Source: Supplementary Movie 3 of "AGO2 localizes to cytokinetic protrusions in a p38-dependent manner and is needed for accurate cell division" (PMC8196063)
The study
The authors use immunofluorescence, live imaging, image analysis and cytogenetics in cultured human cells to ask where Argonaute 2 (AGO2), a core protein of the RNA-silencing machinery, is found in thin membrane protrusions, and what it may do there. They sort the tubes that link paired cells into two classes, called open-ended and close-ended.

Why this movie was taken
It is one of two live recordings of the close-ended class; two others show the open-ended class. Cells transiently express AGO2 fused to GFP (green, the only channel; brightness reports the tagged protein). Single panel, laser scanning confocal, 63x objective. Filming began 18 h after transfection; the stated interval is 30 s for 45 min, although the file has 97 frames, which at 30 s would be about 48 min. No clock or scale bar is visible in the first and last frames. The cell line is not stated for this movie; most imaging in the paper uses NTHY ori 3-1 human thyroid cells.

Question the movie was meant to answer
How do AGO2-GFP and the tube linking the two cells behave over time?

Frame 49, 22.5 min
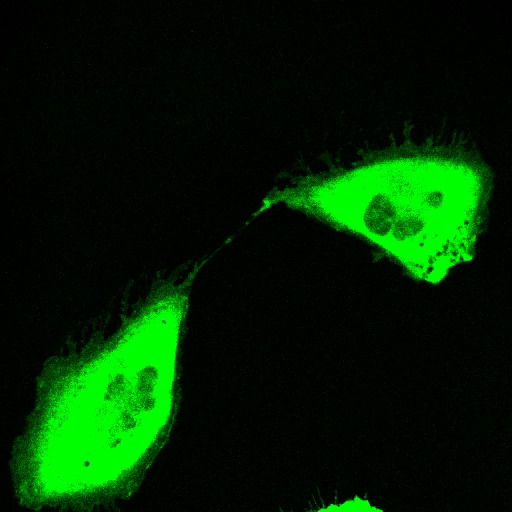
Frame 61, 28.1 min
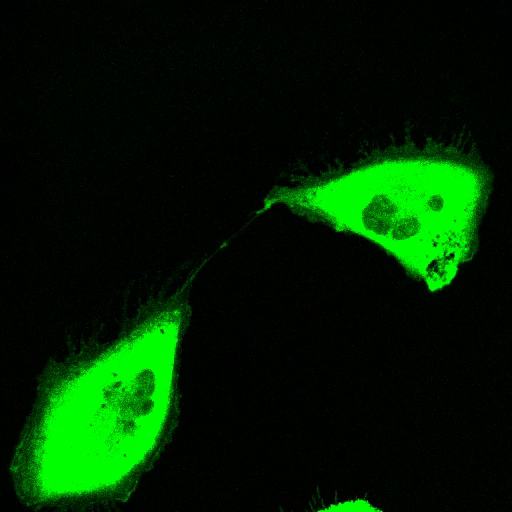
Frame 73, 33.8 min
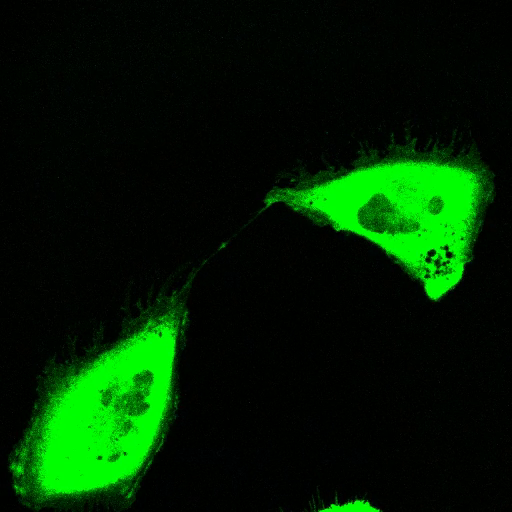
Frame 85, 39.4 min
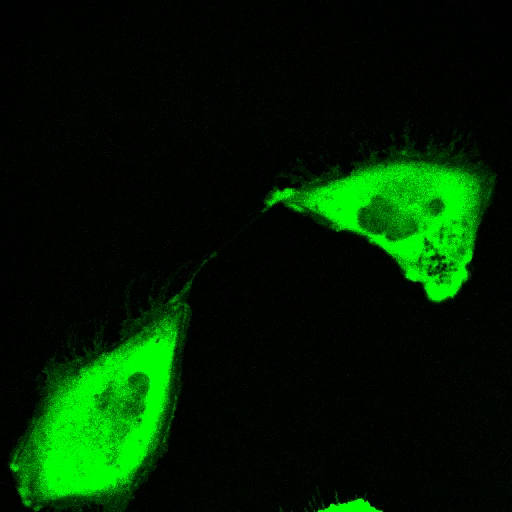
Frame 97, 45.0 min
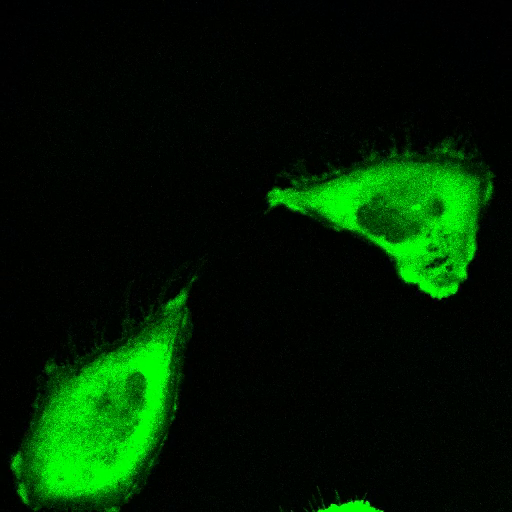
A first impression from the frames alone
The bridge becomes lopsided minutes before the upper arm disappears, and the swelling goes to the lower cell. From about 34 min the swelling moves steadily toward the lower cell, the lower arm thickens and the upper arm loses signal, although the lower cell front barely retreats. The upper arm becomes untraceable only at about 40-42 min, and then the swelling retracts faster. The asymmetry therefore precedes the apparent separation by several minutes. Established: abscission can fall on one side of a midbody, leaving it with one daughter (PMC6174351). Inference: the upper arm was already weakening or thinning and the lower arm shortened actively, so the side of loss may be readable in advance from AGO2-GFP distribution. Rupture under traction is a rival.

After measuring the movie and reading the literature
Bridge swelling slides away; a thread remains
In one filmed cell pair the bright knot on the bridge slides into the lower cell while the upper arm stretches and fades, but averaging the last frames shows a faint thread still joining the two sides, so neither a break nor an early sign of which arm will go is shown.

What counts against the finding comes first. The claim that the upper arm disappears is not upheld. Averaging frames 92-97 shows a faint ridge in 8 of 8 segments between the upper stub and the retreated tip, where a parallel null line is empty. It is displaced about 2 px from the old arm, so a leftover of video compression is unlikely, though not excluded. My first test lost the arm at frames 88-94 because it was less sensitive. The first reader named an arm still present after 42 min as a refutation; a thread is present, but whether it is intact membrane, a retraction fibre or a defocused arm is untested.

The lower arm does not thicken: at fixed places it stays about as wide and as bright over frames 61-85. The swelling slides down an arm that is brighter toward the cell.

The forecast fails the one test available. In Movie 4 the arm that later trails and fades was 2.1-6.6 times brighter at frames 13-40 (edge-filtered): 0 of 1. In the main pair the ratio wandered between 0.9 and 2.4 and was near 1 just before the slide. Both open-ended tubes reach 2.6-2.7 with no loss by the end, so moderate lopsidedness is not specific. The test that would settle it, many pairs with tubulin, ESCRT-III or membrane markers in z-stacks, cannot be run on these files.

What is seen is simple. The swelling leaves its earlier range at frame 74 (34.2 min), with fitted breaks at frames 70 and 85, and ends 45 px away. The upper arm stretches and fades more than dimming and stretching alone predict (32-37% left, 56% expected), and its stub draws back. The literal order, lopsided at about frame 79 and hard to see by 88-94, holds in 1 of 1 pair, but steady fading past a visibility limit would also give it. One-sided retraction occurs in 2 of 2 close-ended pairs, toward opposite sides of the frame. I claim nothing beyond these two pairs.

The cause is untested: traction, loss of microtubules before membrane, true separation with a fibre left behind, defocus and light damage all remain.

The source paper says these bridges break and that AGO2 regresses with the midbody and arm; Fig. 1h shows a gap, as thresholded surfaces would. Figs. 3, 4, 9, S5 and S6 are fixed cells. Separate microtubule and membrane cuts are known, one-sided inheritance is known, and a side-related asymmetry is known for caveolae. What is left as new is small: the timing, and a faint thread after the apparent break.

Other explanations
Causes of the faint thread and retreat, roughly exclusive. (a) Traction thins the arm to a tether, about 35%. FOR: arm stretches 57 to 81 px, lower cell withdrew far. AGAINST: no snap, speed changes smoothly. (b) Inner support (microtubules) on the upper side lost first, membrane thread remains, about 25%. FOR: two speeds, stub shortens back while a thread persists; AGO2 overlaps tubulin in fixed bridges (Fig. 4); separate cuts known. AGAINST: no local weak point beside the swelling (near/far ratio 0.2-0.36 at f61-88); no tubulin imaged. (c) True separation with a retraction fibre left on the glass, about 15%. FOR: similar fibres nearby. AGAINST: the line moved sideways about 2 px. (d) Arm largely intact but out of focus, about 15%. FOR: scene dims. AGAINST: faster slide of the swelling. (e) Full break and codec ghost, about 10%. AGAINST: sideways shift, null chord empty. Active shortening of the lower arm against elastic release, and light damage (cells shrink, vacuoles), cannot be separated.

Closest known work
Nearest: PMC8196063 (opened), the source: same movie, one-sided regression of AGO2 with midbody and arm; left as new: timing, the fixed-site test of the lower arm, and the faint thread after the apparent break. PMC10908825 (opened): microtubule cut well before membrane cut, mean gap 185 min in HeLa; here no microtubule marker and about 7-9 min between first slide and faster slide. PMC6174351 (opened): one-sided cut leaves the midbody with the opposite daughter; no AGO2. PMC9730121 (opened): reviews bridge tension, and a caveolae pool higher in one daughter correlating with the side of first abscission; same idea of a side predictor, different marker. PMC5823655 (opened): bridge stretches until it ruptures, in fibroblasts after midbody loss.

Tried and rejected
Stage drift. Contaminated arm measures in checks, replaced by; a check upper-arm values after f91 unused; its null sometimes hopped onto the bridge. Mis-seeded Movie 4 track, redone in a check. Local weak point beside the swelling: not found. 'Arm lost at f88-94' from my first report: withdrawn after checks. 'Arm later lost' in Movie 4: narrowed to 'arm that trails and fades', since part persists in f70. Movies 1 and 2 as clean negatives: rejected, they show ratios up to 2.6-2.7 too. Literature searches showed no AGO2 forecast in the titles and openings returned. No micron scale used.

